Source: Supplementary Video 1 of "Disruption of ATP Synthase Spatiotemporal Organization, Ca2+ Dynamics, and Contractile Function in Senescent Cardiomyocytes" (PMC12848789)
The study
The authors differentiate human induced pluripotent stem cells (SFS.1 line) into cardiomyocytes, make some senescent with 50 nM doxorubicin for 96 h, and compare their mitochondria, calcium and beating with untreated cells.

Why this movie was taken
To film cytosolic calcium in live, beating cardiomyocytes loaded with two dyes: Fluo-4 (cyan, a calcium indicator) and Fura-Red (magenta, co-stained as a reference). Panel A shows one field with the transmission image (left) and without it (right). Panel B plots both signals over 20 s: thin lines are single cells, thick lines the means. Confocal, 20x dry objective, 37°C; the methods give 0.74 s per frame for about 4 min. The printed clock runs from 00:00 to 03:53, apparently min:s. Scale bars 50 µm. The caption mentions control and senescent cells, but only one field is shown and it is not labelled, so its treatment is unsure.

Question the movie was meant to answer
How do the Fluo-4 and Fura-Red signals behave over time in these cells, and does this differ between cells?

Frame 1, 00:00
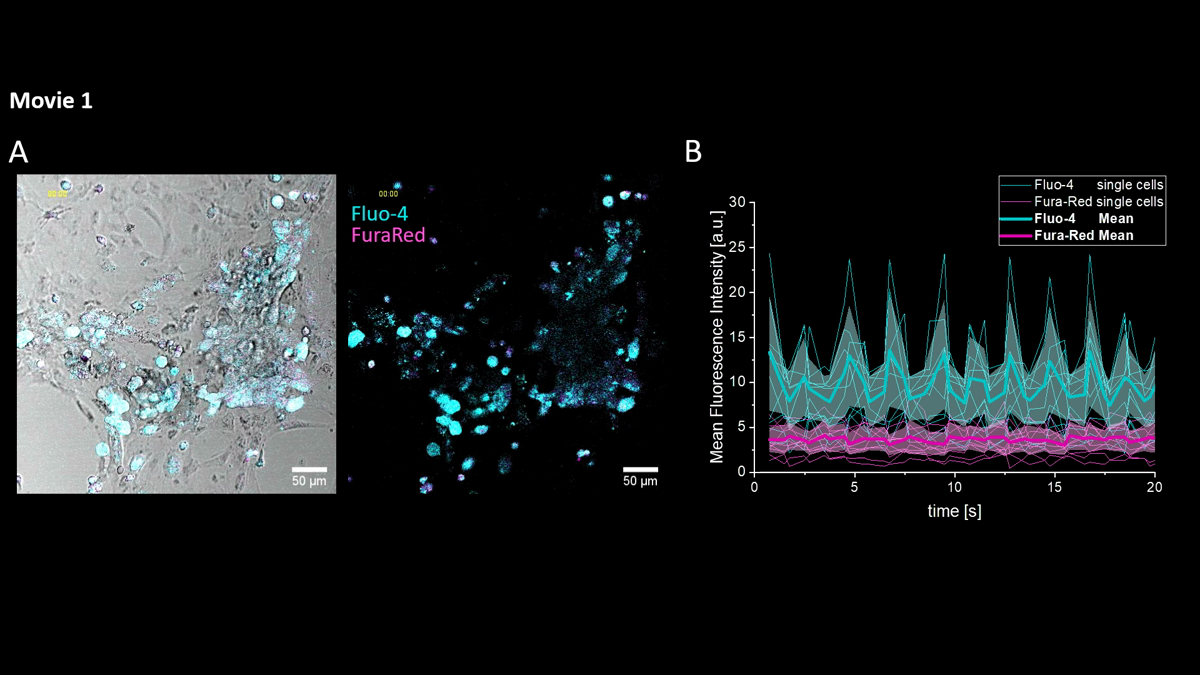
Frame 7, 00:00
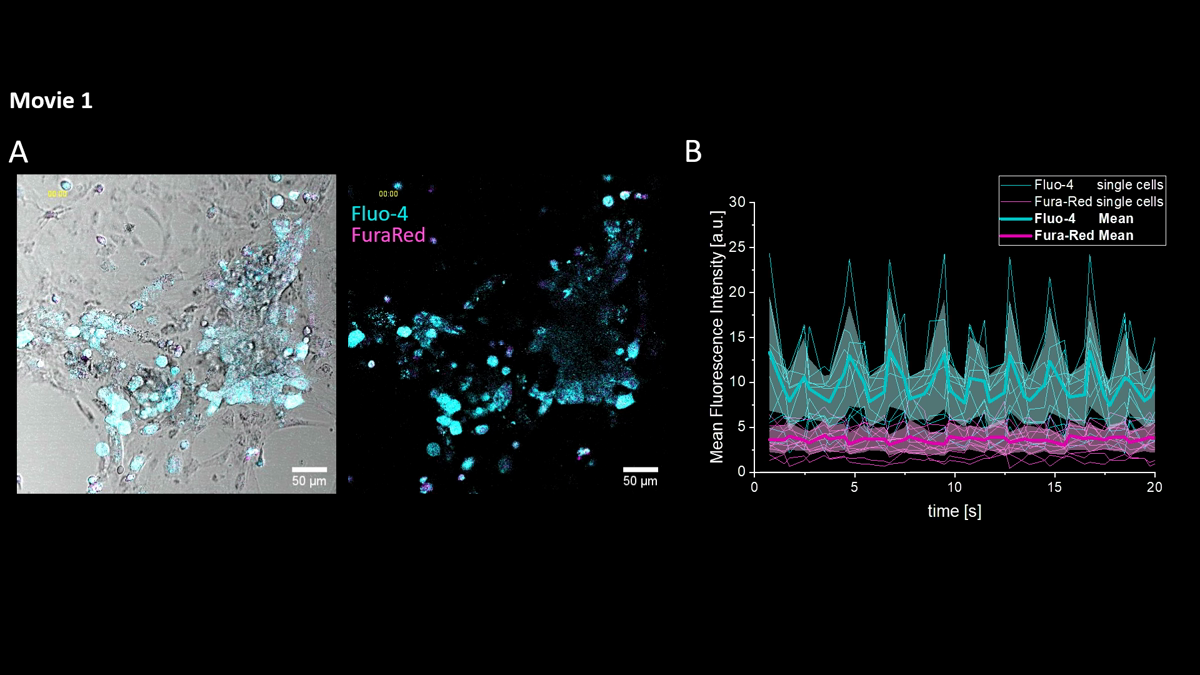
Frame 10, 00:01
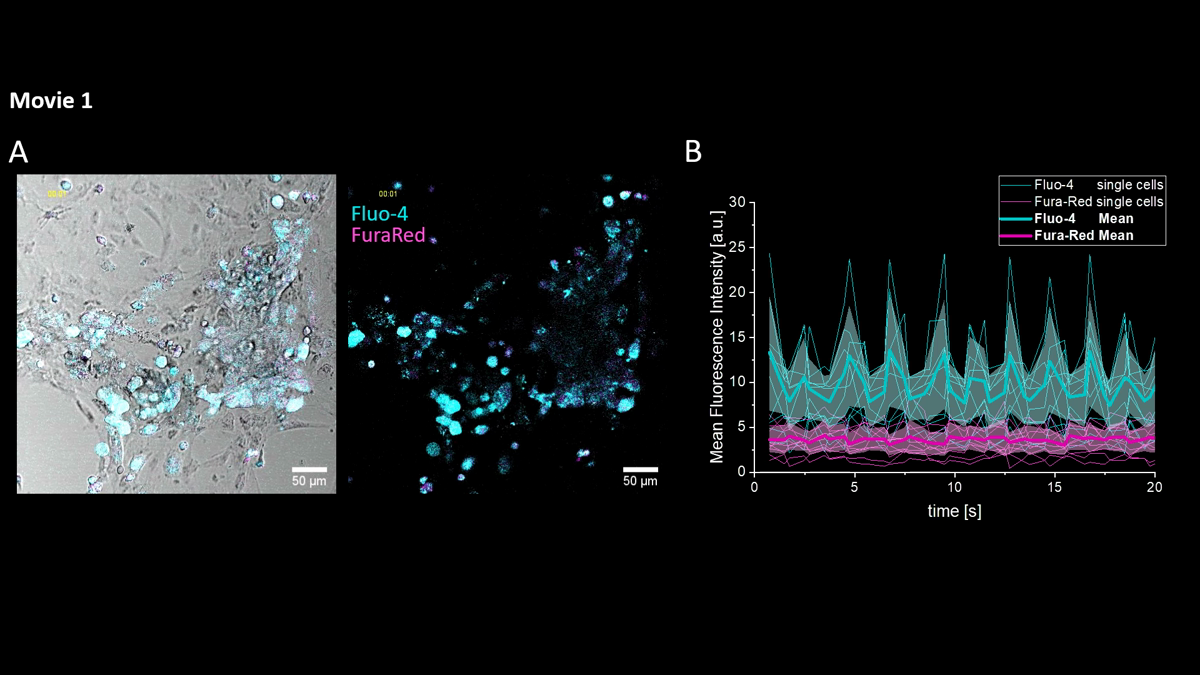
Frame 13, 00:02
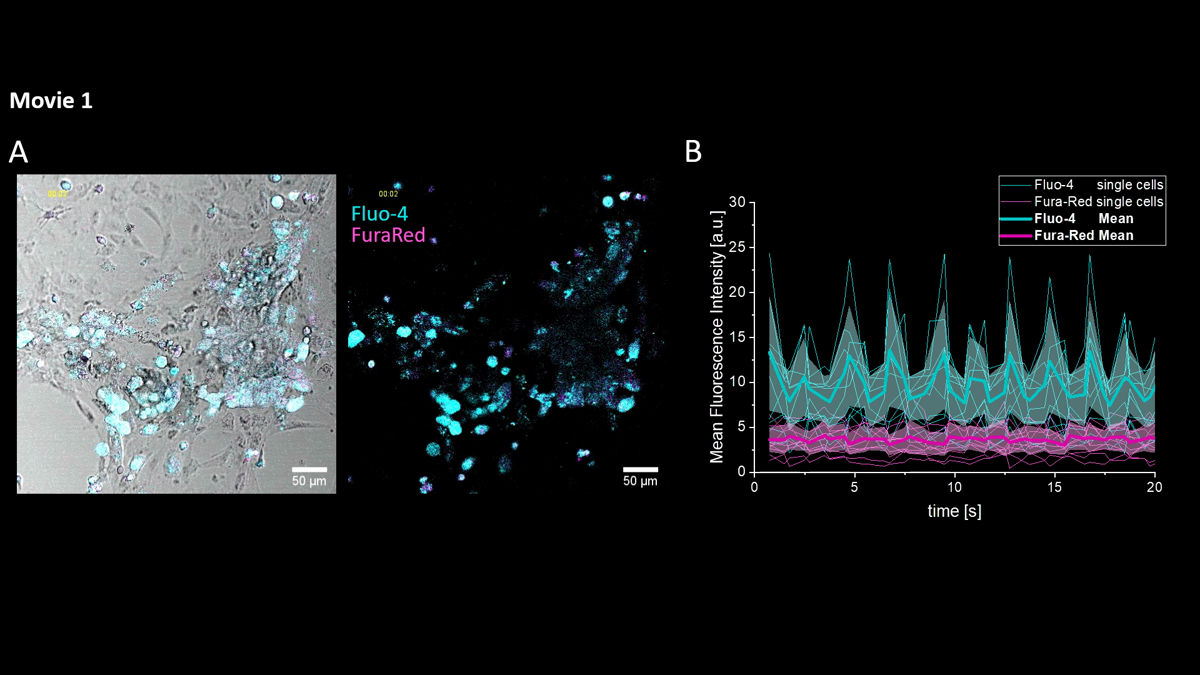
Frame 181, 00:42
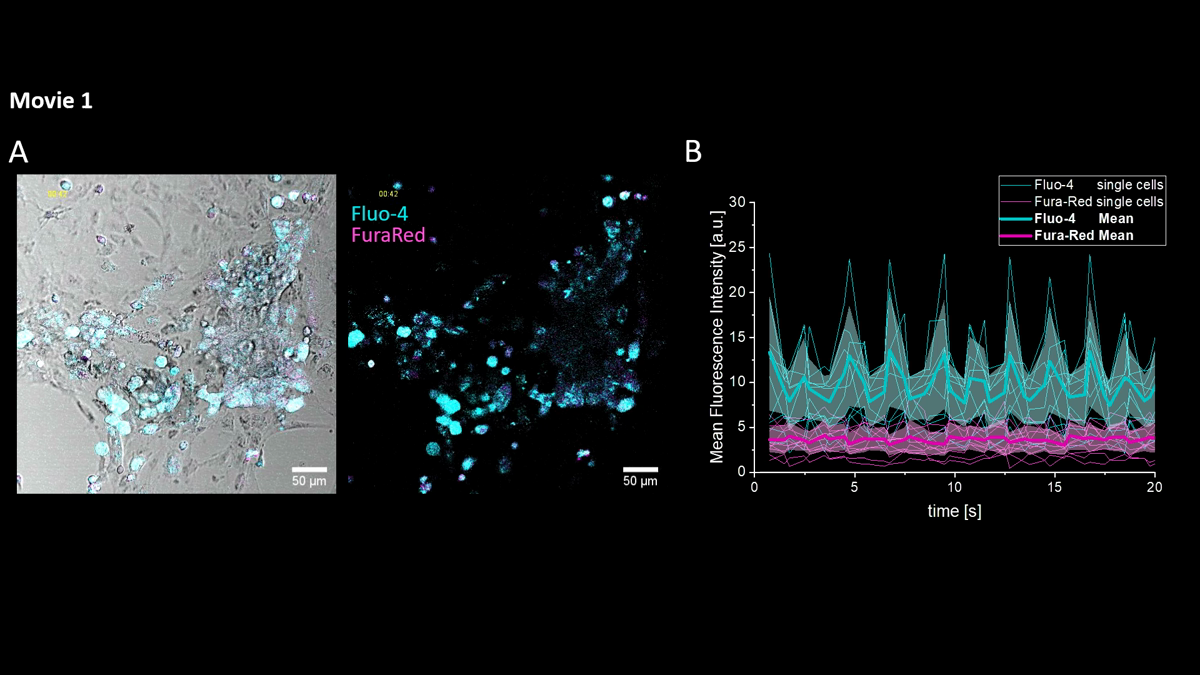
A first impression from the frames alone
The upper arm fires before the lower band in nearly every beat, with a lag far too long for ordinary conduction. In the frames, the arm's Fluo-4 rises and its Fura-Red tint fades while the band is still at rest. The band usually peaks one 0.74 s sample later, when the arm is already dim. This holds from the first beats to the last. The opposite dye changes argue against motion alone, and line scanning can account for only about 0.3 s at most. Published conduction in iPSC-cardiomyocyte sheets would cross this distance in a few milliseconds. A fixed order with so long a lag suggests a pacing site in the arm followed by a very weak electrical junction, relay through poorly excitable cells, or a slow calcium wave. Averaging the whole field, as in panel B, would hide this and broaden the mean transient. If doxorubicin-treated fields showed it more often, lost coupling could be a senescence trait, but the treatment here is unknown.

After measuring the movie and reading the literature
One heart-cell island: lower half beats late
In one island of beating stem-cell-derived heart cells, the upper part fires first and the lower part follows roughly three-quarters of a second later in 70 of 76 detected beats over four minutes; why it is so late was not tested.

First, what could not be tested: no voltage, connexin, blocker, fast imaging or labelled control field exists here, so the cause of the delay is inferred. Everything below concerns one island in one field.

The island behaves as two beating domains. The upper arm's calcium rises, and about one sample later the lower domain rises, when the arm is already dim. After removing repeated frames there are 325 samples at about 0.72 s. Arm and band Fluo-4 are anticorrelated at lag 0 (-0.45) and correlated one sample later (0.75), against a shift null maximum of 0.22.

Contraction, read from the transmission image, gives an independent check. Each region's motion follows its own calcium at lag 0 (0.96, 0.97), and band motion follows arm motion by one sample (0.93). Of 76 arm beats, 70 have exactly one band beat after them, 2 have none and 3 have two. That count is weak alone, since shifted data reach 68. The timing is not: lag SD is 0.11 s against a null minimum of 0.58, and same-beat intervals correlate at 0.95 against a null maximum of 0.38. Unrelated beating would not give this; a shared driver could.

The lag is about 0.7-0.8 s in the sample clock. Simulation shows the estimators snap to whole samples, and scan order can add or remove up to about 0.25 s, so the real delay is about 0.5-1.05 s. The dye ratio agrees, though Fura-Red moves opposite to Fluo-4 in the band only.

Where the delay lies is only partly clear. The arm is nearly synchronous, and so is the left part of the lower domain. Rows 120-165 between them hold most of the delay. But the right mid-island leads the band by about 0.2-0.3 s with weak correlation, which speaks against one clean step, unless arm light leaks in. A uniform slow wave is disfavoured, not excluded.

The simplest reading, about 50%, is an upper pacing site and a weak link near the visible border between a dark heap and a flatter sheet. Mechanical triggering, a common hidden driver and graded slow spread remain open.

In the text read, the paper does not report the lag, and neither Fig. 5 nor Fig. S10, the figures showing this experiment, plots timing by place. Its other two movies cannot test it. The nearest known result is a 102 ms step delay across a fibroblast spheroid; poor regional calcium synchrony in plated iPSC-cardiomyocyte clusters is also known. What is left as new is the size of the delay with near one-to-one following, in one unlabelled, slowly sampled island. Nothing can be said about senescence. Fast voltage and calcium imaging with a gap-junction blocker would decide.

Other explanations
1. Graded slow spread (slow conduction or calcium wave) over part or all of the path, about 15%. For: intermediate timing in rows 120-160, and the right mid lead. Against: a uniform 150 µm/0.79 s wave predicts about 0.3 s across the arm and about 0.2 s from mid to band; the arm is flat and mid-to-band shows about 0.1 s. Scan order could hide up to about 0.1 s, so this is disfavoured, not excluded.
2. Mechanical triggering, 15%. For: mid-island motion has a component at the arm's beat (0.43 at lag 0, 0.52 at +1), so force is transmitted. Against: nothing shows that a tug triggers calcium.
3. Common hidden driver, or two pacemakers phase-locked with the lower one lagging, 18%. For: shared intervals are equally expected, and a left cluster also follows at +1 sample (0.49). Against: a common driver still needs a path difference of most of a second.
4. Scan order, repeated frames, motion or focus artefact, 1%. Against: repeats were collapsed, scan shift is at most about 0.25 s, and contraction shows the same lag.
5. Band drives arm about 2.1 s later, 1%. Against: timing SD 0.33 versus 0.11 s; interval r 0.47 versus 0.95.

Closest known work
Nearest, PMC5929561 (opened at passages): action potentials cross a fibroblast spheroid between cardiomyocyte spheroids with a discontinuous step delay of 102 ± 27 ms versus 6 ms through muscle; 9 of 35 blocked. Same: delay localised at a weak link. What is left as new: a spontaneous, unpaced hiPSC-CM island with a lag 5-10 times longer yet nearly one-to-one.
PMC10891142 (opened): model of fibroblast links; quotes delays of 11-68 ms.
PMC4710702 (opened): regional Ca2+ synchronisation in iPSC-cardiomyocyte clusters is progressively lost on plate; passages read give no fixed-order lag.
PMC9031673 (opened): review; about 5 cm/s in stem-cell-derived cardiomyocytes, low Cx43; 150 µm would take about 3 ms (my arithmetic).
PMC10920281 (opened): myofibroblasts slow rat monolayers, 151 to 127 mm/s; cites Gaudesius 2003 for insert-length-dependent delay, which I could not open.
PMC13271624 and PMC8178324, opened at passages: connexin vesicles improve hiPSC-CM synchrony; attached clusters share an interval.

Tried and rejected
Template beat fitting (1.18 s) failed its split-half test (arm halves 0.5 s apart). The first version of this report called the delay confined to a narrow strip and the lower domain flat; noise-matched calibration and direct within-domain tests support this for the arm and the left lower domain but not the right mid-island, so the claim is narrowed and graded spread raised from 4% to 15%. It also treated 70 one-to-one beats as strong by itself; shifted data reach 68, so the weight now rests on timing SD and interval correlation. The ±0.11 s SD is partly snapping to whole samples. Apparent lengthening of lag around the third quarter and beat-to-beat amplitude changes are within what 0.72 s sampling can produce and were not pursued. Strip mixture regression (24-46% explained) could not separate optical overlap from true intermediate timing. Scan direction could not be determined. No claim about senescence: the field is unlabelled.

